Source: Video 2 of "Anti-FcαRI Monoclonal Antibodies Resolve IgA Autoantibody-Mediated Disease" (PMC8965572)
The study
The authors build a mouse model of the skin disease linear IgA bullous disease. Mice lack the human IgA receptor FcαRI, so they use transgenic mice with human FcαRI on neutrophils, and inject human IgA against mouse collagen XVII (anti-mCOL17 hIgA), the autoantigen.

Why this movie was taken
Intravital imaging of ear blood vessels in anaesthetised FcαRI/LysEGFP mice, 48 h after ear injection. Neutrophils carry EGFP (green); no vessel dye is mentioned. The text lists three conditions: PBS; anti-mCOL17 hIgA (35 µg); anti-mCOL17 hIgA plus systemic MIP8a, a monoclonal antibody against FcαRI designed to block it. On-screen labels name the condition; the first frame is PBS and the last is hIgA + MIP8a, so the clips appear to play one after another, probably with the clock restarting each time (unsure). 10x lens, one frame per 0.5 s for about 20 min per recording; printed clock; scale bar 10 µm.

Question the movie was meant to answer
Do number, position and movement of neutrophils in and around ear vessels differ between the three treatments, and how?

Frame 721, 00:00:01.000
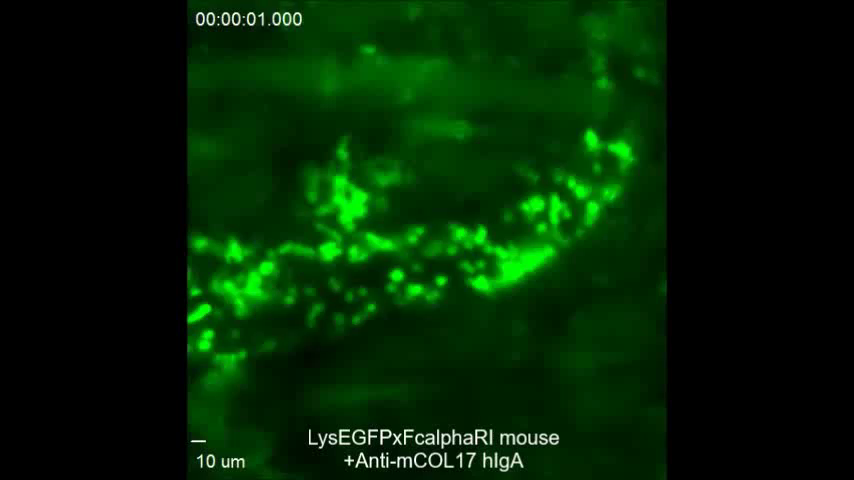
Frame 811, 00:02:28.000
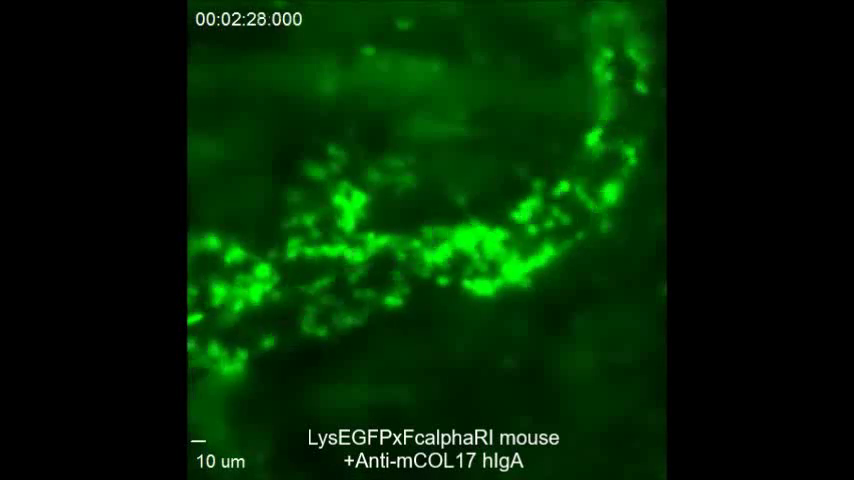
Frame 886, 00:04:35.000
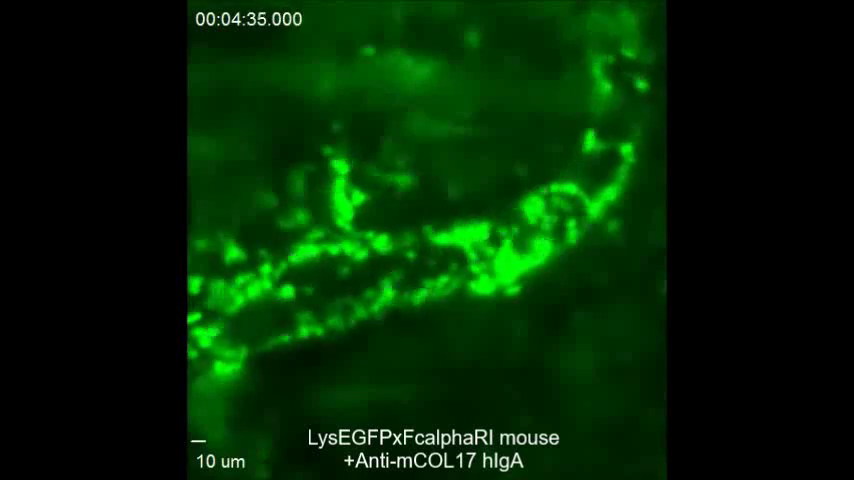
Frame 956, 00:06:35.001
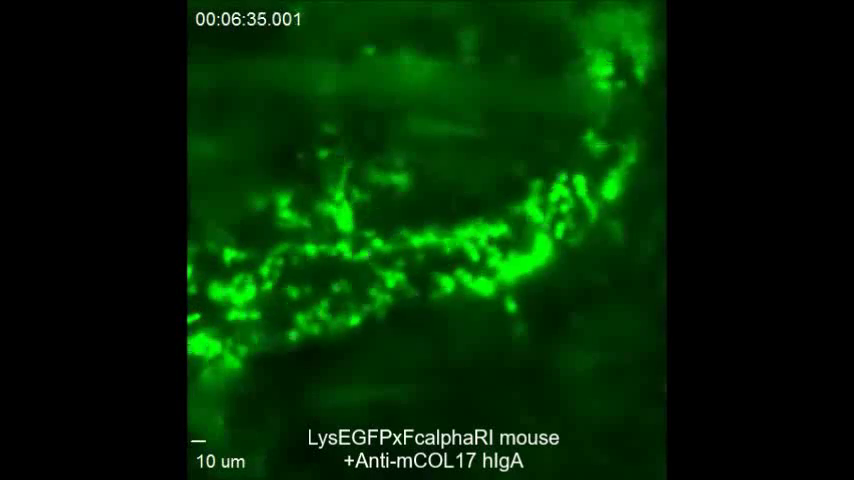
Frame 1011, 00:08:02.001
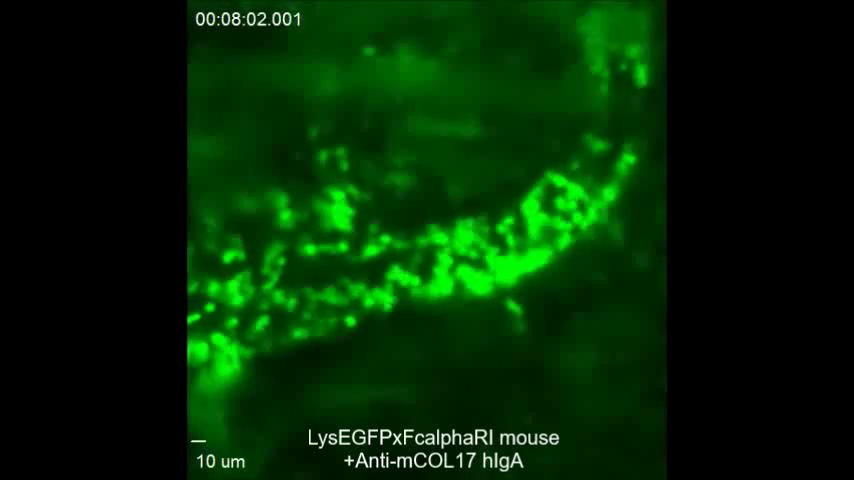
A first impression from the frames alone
The crowded IgA vessel may be a lymphatic rather than a venule. Seen: the structure is wide (about 50-80 µm), curved and uneven in calibre. It is filled across the lumen, and its traceable cells drift at only about 0.4-1 µm/s. A side cluster sends cells toward it throughout. The PBS and MIP8a channels are narrow (20-25 µm), straight and dark, with faster rollers. Established: initial lymphatics in mouse ear skin can have this calibre with slow flow, and neutrophils can enter lymphatics from inflamed skin. No vessel dye was used. Inference: some of the 'arrest and slow rolling' could be neutrophils that already left the blood and are draining. This would also explain why cells outside move toward the vessel. A wide, congested venule remains the default reading.

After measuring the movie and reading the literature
Crowded IgA vessel behaves like an inflamed venule
In the one IgA-injected ear filmed, a neutrophil was followed leaving a wide crowded vessel into nearly empty skin, which fits an inflamed blood venule better than a draining lymphatic, although no label in the study settles it.

The question was whether the crowded vessel in the IgA-injected ear is a lymphatic draining neutrophils that had already left the blood. The description is partly right; the reading is not supported. The tests that would settle it, a blood tracer and a lymphatic wall marker, cannot be run on this movie.

What is there. The cell-filled band is about 43-55 µm wide over most of its length, against dark channels of 16 and 21 µm in the PBS and MIP8a clips. It holds about 68 detectable cells per frame; the strip of tissue below holds about 2.5. Most cells are held or creep: the average pattern shifts about 6 µm/min toward the upper right, slower than first reported. About 8% of spots appear in one frame only, as cells moving faster than 0.8 µm/s would, 35 times denser than in the tissue strip. Crowding prevents a better speed or a firm direction for them.

Two results do not favour a venule. The slow crawl, and its 68% bias in one direction, match neutrophils in cremaster lymphatics, at 4.3-5.8 µm/min and 64-68% with the flow. Arrested and crawling cells in an inflamed venule would also fit (established knowledge). And gaps in the crowded lumen are not clearly dark, as blood was in the control channels, though haze may hide this.

The best evidence is direction across the wall, and it rests on few cells. One cell bulges from the outer margin, narrows to a stalk, detaches and moves about 19 µm into almost empty tissue in 300 s. One more outward trace is seen at the bend, and weaker ones at the first spot; neither site shows an inward trace. I did not count crossings along the whole wall. A lymphatic collecting cells should show mainly the reverse and needs a supply. The supposed supply, the inner side cluster, shows no consistent net movement toward the vessel among cells slow enough to link. That this is a venule under heavy recruitment is inference.

The source paper says the same. It calls the filmed vessels blood vessels, reports wall accumulation and extravasation, outlines this vessel and puts its arrow near the followed cell. The passages read give no vessel dye, width or speed. The other files add no second IgA FcαRI ear: two are copies, and Video 1 shows dark vessels with wall cells.

A venule is about 85% likely, a lymphatic 8%, an overlapping mixture 6%. All of this concerns one vessel in one ear.

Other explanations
1. Lymphatic vessel carrying already emigrated neutrophils (about 8%). For: crawl speed and directional bias close to the 4.3-5.8 µm/min and 64-68% with flow in cremaster lymphatics, width, no clear dark column. Against: 1 followed outward crossing and 1 further outward trace, sparse cells outside, no net inward movement of linked side-cluster cells. The quick cells do not exclude it: leukocytes in lymphatic capillaries are not carried by the 3-5 µm/s flow, but one T cell rolled at 16 µm/s in an ear collecting vessel.
2. A venule with a lymphatic or a perivascular cell cuff overlapping in the projection (about 6%). For: widefield, cells along both margins and above, the side cluster. Against: single-frame spots occur over the whole width. Some counted cells may still be just outside the wall.
3. Artefact of focus, drift, saturation or compression (about 1% for the vessel as a whole). The tissue control gives almost no single-frame spots. Late in the clip the band thins and its width becomes unreliable.

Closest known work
PMC8965572 (source, opened): nearest; same clip, read as blood-vessel accumulation and extravasation. Left as new: only the width and speed numbers and the crossing of one cell.
PMC5347029 (opened, passages): LysM-GFP neutrophils in cremaster lymphatics crawl at 4.3-5.8 µm/min, 64-68% with the flow. Same: slow, biased crawling. Differs: cells enter from tissue; identified lymphatic; other organ.
PMC8161367 (opened, passages): review of leukocytes in skin lymphatics; active crawling in capillaries at 3-5 µm/s lymph flow, passive transport in collectors.
PMC6440485 (opened, passages): T cells and dendritic cells arrest and cluster in ear lymphatic capillaries; not neutrophils.
PMC7700516 (opened, passages): ear-lobe venule leukostasis and slowed rolling in diabetes; same kind of congestion, other cause.

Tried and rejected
Dark-lumen test for blood: clear in PBS and MIP8a, inconclusive in the IgA ear because of haze and uneven background. Direction of the quick spots by correlation: peaks at both +15 and -20 px in the IgA ear, so ambiguous, although PBS and MIP8a gave one-sided peaks. Speed floors above 1.2 µm/s: at or near chance. Search for rhythmic pumping: only slow changes near 0.004 Hz; 6.7 s sampling would alias faster beats, so absence means little. Intensity lag between neighbouring windows: weak. Not run: a full count of inward and outward crossings along the wall. One script returned nothing and was rerun.

